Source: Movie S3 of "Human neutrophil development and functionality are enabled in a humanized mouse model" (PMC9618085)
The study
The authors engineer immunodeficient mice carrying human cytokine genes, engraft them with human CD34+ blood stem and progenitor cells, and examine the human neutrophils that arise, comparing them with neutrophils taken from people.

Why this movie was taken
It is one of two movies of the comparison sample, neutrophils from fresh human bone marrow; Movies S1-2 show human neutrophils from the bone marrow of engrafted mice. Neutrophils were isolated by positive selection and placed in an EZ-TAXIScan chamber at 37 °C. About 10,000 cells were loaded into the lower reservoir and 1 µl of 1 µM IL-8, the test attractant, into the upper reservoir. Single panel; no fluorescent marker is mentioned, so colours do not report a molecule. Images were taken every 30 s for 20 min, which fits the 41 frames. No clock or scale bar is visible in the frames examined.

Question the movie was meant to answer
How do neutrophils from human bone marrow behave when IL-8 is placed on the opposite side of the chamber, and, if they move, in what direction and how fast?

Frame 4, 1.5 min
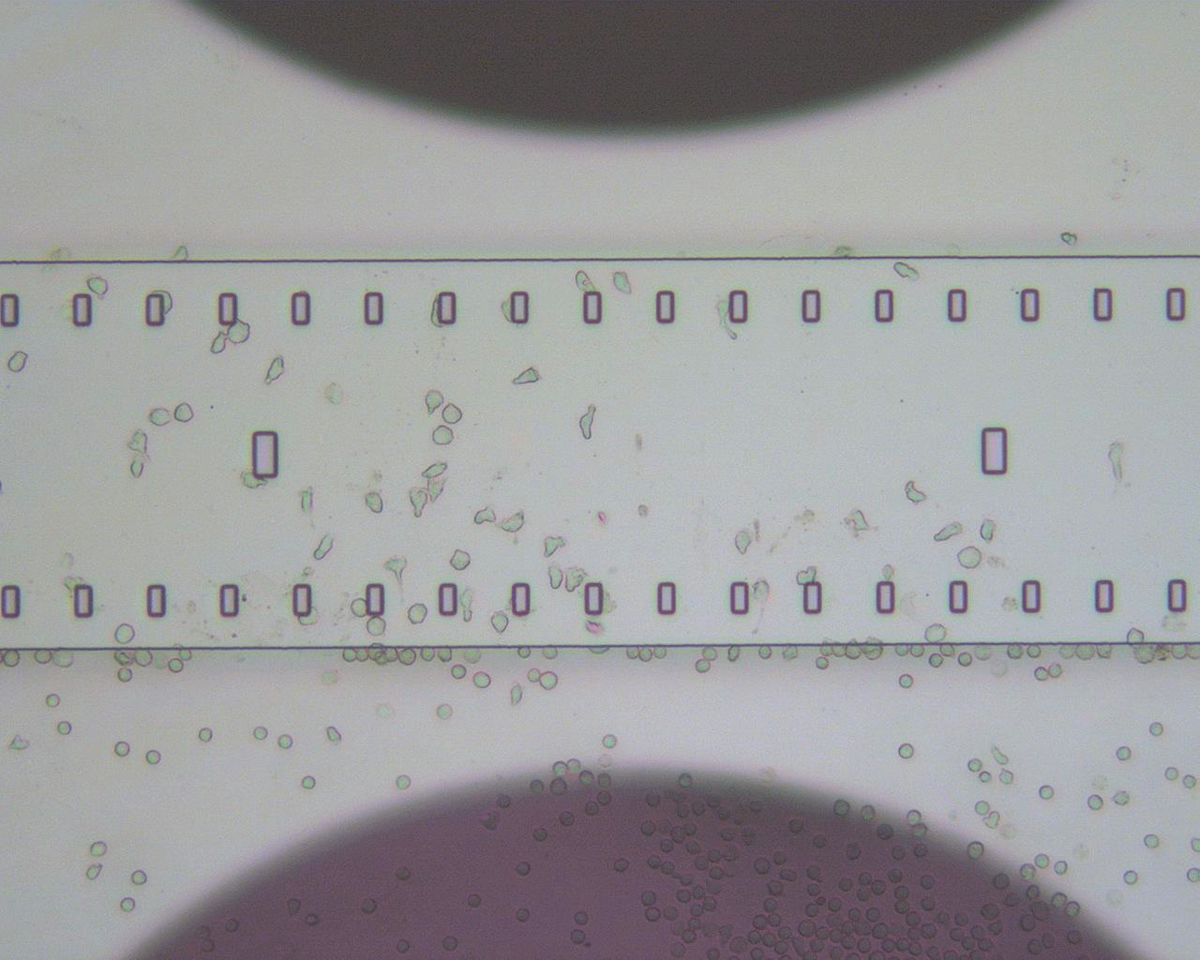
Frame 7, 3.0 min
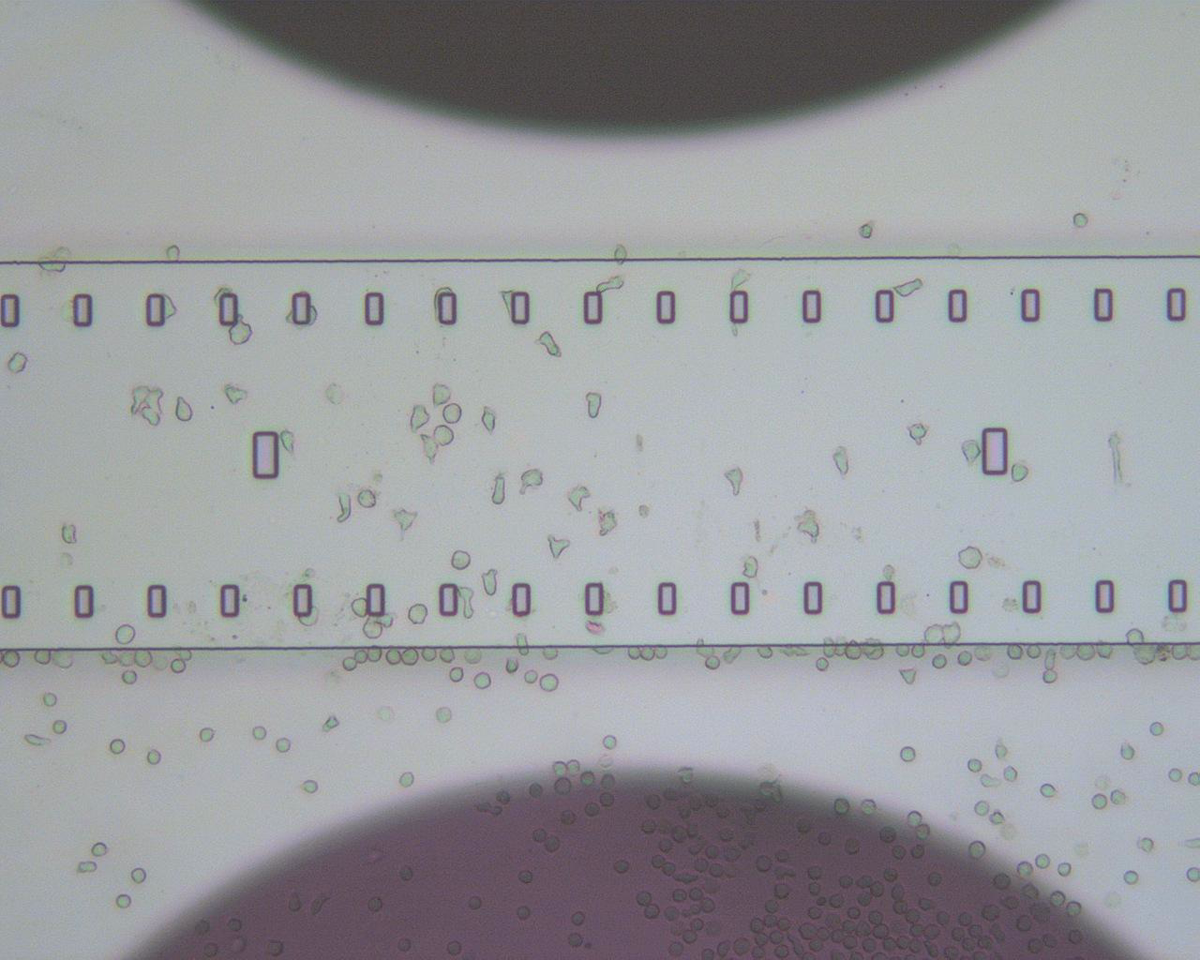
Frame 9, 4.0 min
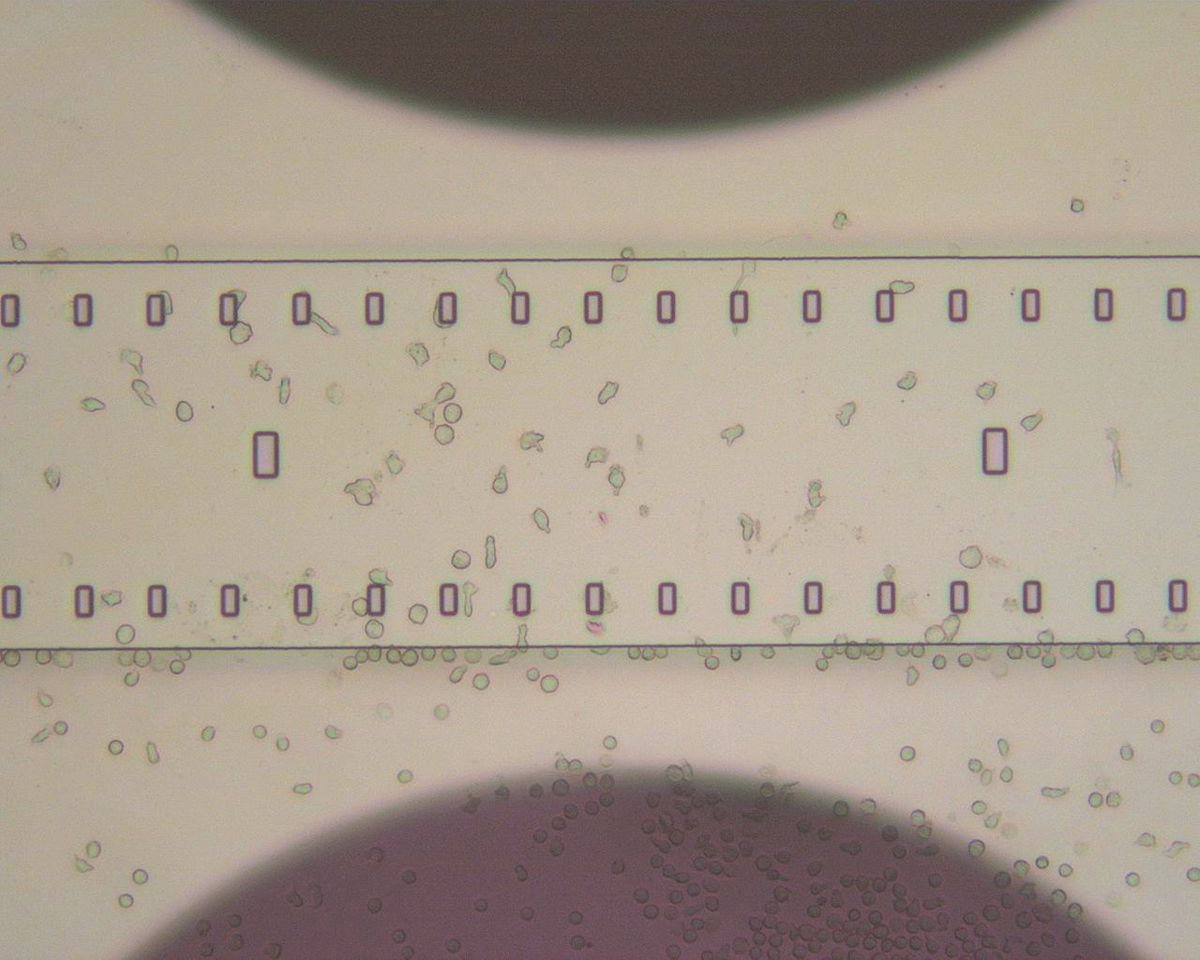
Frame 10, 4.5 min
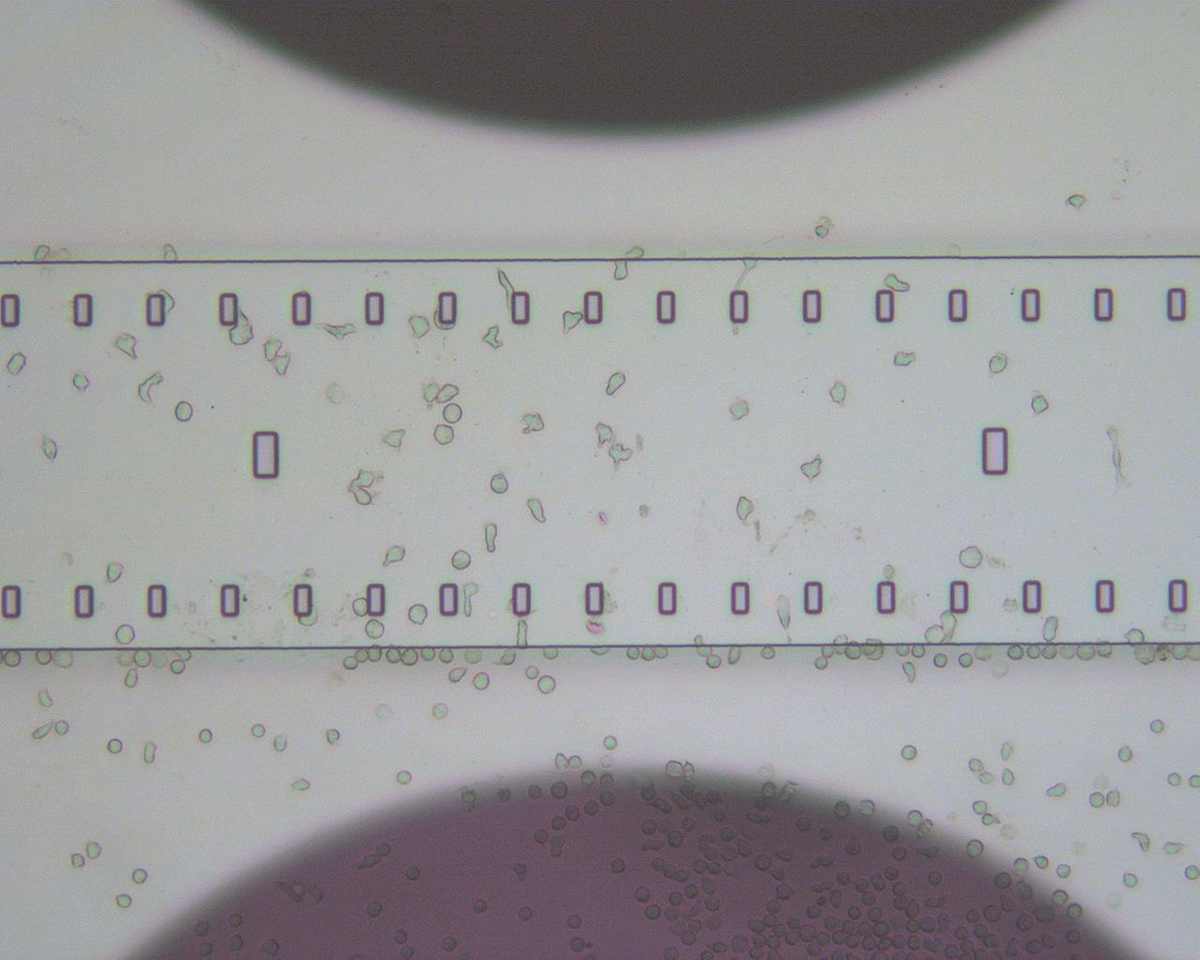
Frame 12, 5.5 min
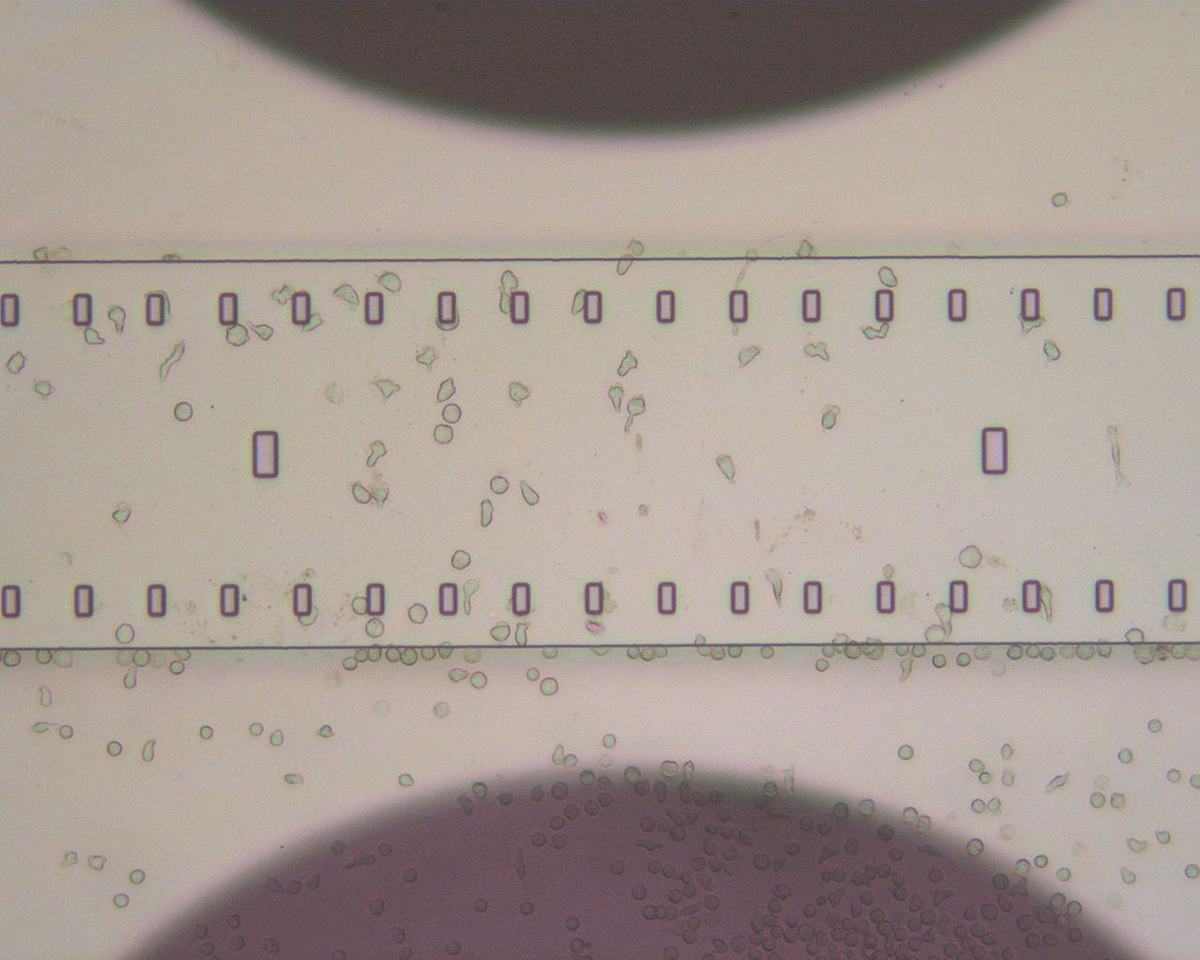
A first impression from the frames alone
Three crawling neutrophils stop one after another at the same spot and become long-term round cells. Seen: the central 'round' cell appears to be a former crawler. An elongated cell advances to this site by about 2.5 min, stalls, and is round by 4.5 min. Two polarized followers then approach from different sides (4.0-6.0 min), draw level with it, reshape without advancing, and round up. Apart from brief pointing by one, all three stay put to 20 min. A fourth cell passes close by at about 8.0 min and keeps going, so the gradient still works there. Consequence: some static round cells are former responders, which weakens immaturity or low receptor level as the general explanation. Inference: a sticky substrate patch, a contact stop signal, or a local attractant or desensitizing cue from the first arrested cell could cause this. Convergence on an arrested cell resembles the start of neutrophil clustering known from other work, but three cells could also stop together by chance.

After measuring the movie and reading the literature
Three crawling neutrophils stop side by side
Three crawling human neutrophils stopped side by side and became lasting round cells; at least one other in the same movie did so alone and no crawler in nine tracked passes stopped at an older round cell, so separate stops that happened to fall together is the likelier reading, though a local signal from the first stopped cell cannot be excluded.

The event is real. All three cells of the trio (3 of 3) were crawlers. The first climbed about 50 px, reshaped on the spot and was round by 4.5-5 min. Its two neighbours each crawled over 150 px, drew level with it at about 6-7 min and rounded by about 9 and 11 min. None left before 20 min. A fourth cell passed about 44 px from the nearest of them and went on.

The secure conclusion is modest: at least four of the static round cells in this movie (the trio and cell 52) are former responders. Others, such as the nearby pair, were already round and static in the first frame.

Why they stopped together is not settled. The decisive tests, a second freshly arrested cell visited by crawlers, a clean floor, an LTB4 receptor blocker and a viability dye, cannot be done from these files. The one test I could add split the evidence. At older round cells, 0 of 9 tracked passes ended in a stop, and three of those passes were by slow cells that later stopped elsewhere. At the first trio cell, 2 of 2 did stop. So round cells in general do not stop crawlers, but this site did, which counts against pure coincidence. A cue from the fresh arrest and a bad patch of floor predict the same counts; a faint speck was there before the first cell parked on it. Against a cue, one follower climbed straight with the first cell ahead of it and then pointed away, the other's leftward heading was ordinary, and both ended farther off than their closest approach.

Separate stops remain my preferred account, at about 60%. Cell 52 rounded alone, 79 px from any round cell, and at least one solitary case occurs in each of the three other movies. The four stoppers were slow and narrow beforehand, but 4 of 24 cells that completed the crossing were as slow, so slowness is not the cause by itself. Three chance estimates for the grouping run from 0.3% to 3.6%; the trio was picked because it looked unusual, so they overstate the surprise.

The source paper reports speed, direction and traces; I opened both figures showing this assay and found no mention of stopping. Human neutrophils halting before the source, including in IL-8, is already measured in mazes (PMC5789854). What is left is one trio. Scoring contacts with freshly and long arrested cells across many chambers would decide it.

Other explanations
1. Contact stop or local cue from freshly arrested A, about 18%. FOR: 2 of 2 against 0 of 9; C headed 23-38 degrees left toward A and bent its front onto it in frames 14-16. AGAINST: B climbed within 18 degrees of straight up with A ahead of it, then pointed 31-34 degrees away; C's heading is within the ordinary spread (5th to 25th percentile -45 to -15 degrees); both moved away after closest approach; 82 passed at about 44 px without turning in. Untested: no crawler visited B, C or cell 52 after they had rounded, so A is the only freshly arrested cell that was ever tested.
2. Substrate defect, about 18%. FOR: speck under A before arrival; cell 74 also sits near debris; explains why only A's site stops cells. AGAINST: B and C stop about 25 px to either side with no speck visible; cell 52 on clean floor.
3. Gradient collapse, about 2%: 82 and 97 crossed late at 25-37 px/frame. Against me: the median of all tracked non-stoppers falls to 11.6 px/frame in frames 16-20 and 4.0 in frames 21-30, by which time few cells remain.
4. Track swap, under 2%: A, B and C followed in crops. Swaps do occur elsewhere (52/74, 22, 15).

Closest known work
Nearest opened: PMC5789854 (passages). Human neutrophils in IL-8, C5a, LTB4 and fMLF mazes; measures the distance before a 'final stop' and the fraction of maze crossed. Same: individual cells stop before the source, including in IL-8. Left as new: rounding in an open chamber and three stops side by side, one event.
PMC9630475 (opened, passages): EZ-TAXIScan, human neutrophils, including IL-8; infected cells slow from failed rear retraction; its discussion cites stop signals and arrest after zymosan uptake. Differs: elongated, not rounded.
PMC6856356 (abstract opening only): Cxcr1 desensitisation limits clustering at zebrafish wounds.
PMC7372224 (abstract opening only): LTB4-driven swarms in damaged tissue; dense clusters, unlike this spaced trio.
Wang et al. 2018 (confinement-induced arrest): title seen in a reference list only; not available.

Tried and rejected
Contact stopping by round cells in general: not supported, 0 of 9 passes. Convergence by heading: not distinctive for B, weak for C. Chamber-wide gradient failure: rejected by late fast cells. Slowness alone as the cause: not sufficient, 4 of 24 completers equally slow. Shape measures other than width: no significant difference. Chance grouping: 0.3%, 1.5% and 3.6% under three nulls, all post hoc. Excluded from pass counts: 22 and 74 (identity swaps), 15 and 79 (already beside the static cell or segment broken), 72 (near pillar). The first combined run on other movies returned nothing and was redone. Stopper counts are examples, not rates.

